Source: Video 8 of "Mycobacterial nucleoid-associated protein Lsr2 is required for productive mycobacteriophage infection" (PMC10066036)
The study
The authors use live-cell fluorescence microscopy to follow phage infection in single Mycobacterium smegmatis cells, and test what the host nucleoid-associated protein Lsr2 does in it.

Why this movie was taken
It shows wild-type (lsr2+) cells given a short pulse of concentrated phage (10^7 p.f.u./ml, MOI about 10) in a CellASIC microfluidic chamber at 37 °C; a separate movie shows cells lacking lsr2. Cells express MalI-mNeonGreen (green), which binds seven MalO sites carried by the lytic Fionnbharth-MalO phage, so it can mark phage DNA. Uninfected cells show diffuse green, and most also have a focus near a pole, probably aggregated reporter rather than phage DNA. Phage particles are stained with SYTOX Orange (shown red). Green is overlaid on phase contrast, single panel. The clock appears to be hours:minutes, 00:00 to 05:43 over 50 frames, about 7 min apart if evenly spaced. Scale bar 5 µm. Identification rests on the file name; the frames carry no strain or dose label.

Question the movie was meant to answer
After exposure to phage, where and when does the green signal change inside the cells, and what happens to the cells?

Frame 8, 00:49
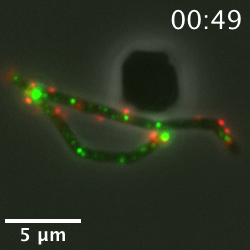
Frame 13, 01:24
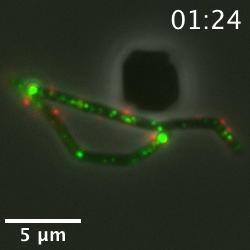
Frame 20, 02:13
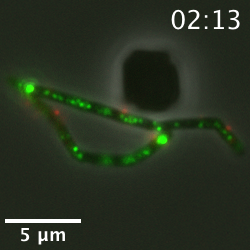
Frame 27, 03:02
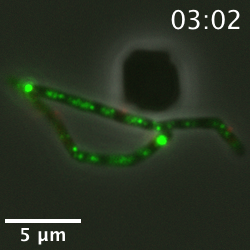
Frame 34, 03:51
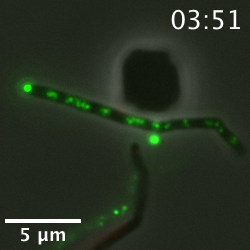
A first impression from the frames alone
The zone-free arm carries a diffuse SYTOX tint through its interior that stops near the bend. From about 00:49 the arm has a faint diffuse SYTOX signal over a length of about 2-3 µm, not only at attached particles. It outlasts most discrete particles, is still visible near 03:44, and fades out near the bend where a septum was inferred. The arc beyond the bend lacks it. This is the one cell that formed no MalI zone and did not lyse in view. SYTOX dyes normally enter only compromised cells, so the arm may have been permeabilised by many adsorbed phage, or dye carried in with phage DNA may have moved to host DNA. Either could explain a failed infection. Out-of-focus particles above or below the cell are the main alternative.

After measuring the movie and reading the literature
Phage dye fills one cell and stays
When dye-labelled viruses infect these bacteria, dye can spread through a cell segment up to a sharp boundary; in three measured segments it faded and the cells later burst, while in part of one segment that never built viral replication zones it stayed nearly constant for over two hours.

The tests that would settle this (z-stack, integrity dye, free-dye control, many cells) cannot be run on these overlays, and one stated refutation came out against the reader: the same tint occurs in cells that go on to form zones.

The tint itself is real and lies in the cell. After subtracting blue from red, the bend side of the arm rises to 17-18 grey levels by frames 9-10 and stays at 12-16 in frames 13-33. It is one narrow ridge inside the phase outline, ends over about 1.2 µm at the bend, and moves away with the filament at frame 34. It runs past the crossing, longer than reported. One part of the description was wrong: the arc also took up dye, weakly, and lost it by about frame 14 before forming zones and lysing.

In S7, one visible bound spot is followed by red over about 7 µm with a sharp end, and that stretch later loses its green at lysis. In S9 the top cell fills at frames 6-7, fades, and loses phase density near frame 46. So 3 of 3 other measured tinted compartments lysed: dye entry does not predict failure. Nor is tint required, since the right arm here lysed without measurable red.

What remains is persistence, in one arm. Fitted decay constants are about 12, 17 and 41 min against about 770 min. Several measurements weaken this. The crossing side of the arm falls by about half. The arm dropped from 17.8 to 13.4 before the fit began. The arc value rests on six points near background. S9 keeps a faint tail for about 3.5 h. In S7 the particle fades as fast as the cell, so bleaching or dye loss could explain that decay. Arc and arm do share one field, so bleaching alone does not explain their difference.

The arm stayed phase-dark with two static foci. That it had stalled and stopped clearing dye is inference. Ethidium export is known in this species; SYTOX export was not tested. Whether dye rides on DNA or enters through the ejection site is open, and a Syto 13 phage study already offers both explanations for host-wide dye.

The source paper shows the S7 tint in Fig. 4c under the label Ejection; the passages I read do not describe it or the zone-free arm. I rate this a sound new case of a known kind, with an untested one-cell hint about retention.

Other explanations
1. Out-of-focus particles above or below: about 5% for the bend-side stretch. Against: uniform ridge, sharp end, flat while particles fade. For: particles overlap the crossing side until about frame 24, and that side does decline.
2. Residual free dye through an ejection hole rather than dye carried on DNA: about 40%, not separable. For: in S7 diffuse red rises from 2,680 to 23,573 in one frame while the particle falls only from 8,551 to 7,884. Against: four washes in Methods; clipped particles and possible dequenching spoil the budget.
3. Lasting leak in the arm: about 20%. For: persistence; no integrity dye was used. Against: phase density and green do not collapse as at lysis; green does drift down from 35 to 25.
4. Steady renewal by repeated ejections: about 20%. For: many particles on this arm. Against: plateau to frame 33 with few left.
5. Bleaching or dye loss common to all structures: plausible for S7, where particle and cell fade together. It cannot alone explain arc against arm in one field.
6. Green bleed-through: excluded; bright zones have no red.

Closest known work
Nearest: PMC7775415 (opened passages). Syto 13-tagged phage PMBT14 gives fluorescence that penetrates its Pseudomonas host but not a non-host strain it binds; the authors propose injected stained DNA or unbound dye through weakened membrane. Same: cell-wide dye on infection and the same two explanations. Left as new here: the compartment edge, its match to the stretch that lyses (1 cell), and differing loss rates, with one long-retaining arm.
PMC3051877 (opened): M. smegmatis expels ethidium, partly by LfrA; a possible clearance route, but not SYTOX and not phage.
PMC13484751 (abstract only): D29 infection brings propidium uptake with GFP loss and death in M. smegmatis; the abstract describes envelope permeabilisation.
PMC13543884 (opened): phage staining protocol; passages read do not report spreading.
PMC4557362 (search abstract only): SYTOX Orange binding to DNA is reversible.
Lambda SYTOX Orange ejection work recalled from memory was not found, so novelty is not secure.

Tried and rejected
Tests the retention claim needs and that could not be run: z-stack, membrane-integrity dye, free-dye control, DNA stain, raw unclipped channel, counts over many cells; the arm also leaves view after frame 36, so its fate is unknown. A one-particle intensity budget in S7 was dropped because particle pixels were clipped. Early arm green (frames 1-7) was discarded because the path did not fit. The left of the upper filament could not be measured under particles and halo. Mean red in S10, S11 and S4 could not be assigned to diffuse dye. The tinted upper branch of the V-shaped S9 cell looks lysed by about frame 46, but by eye only and under particle glare, so it is not counted.

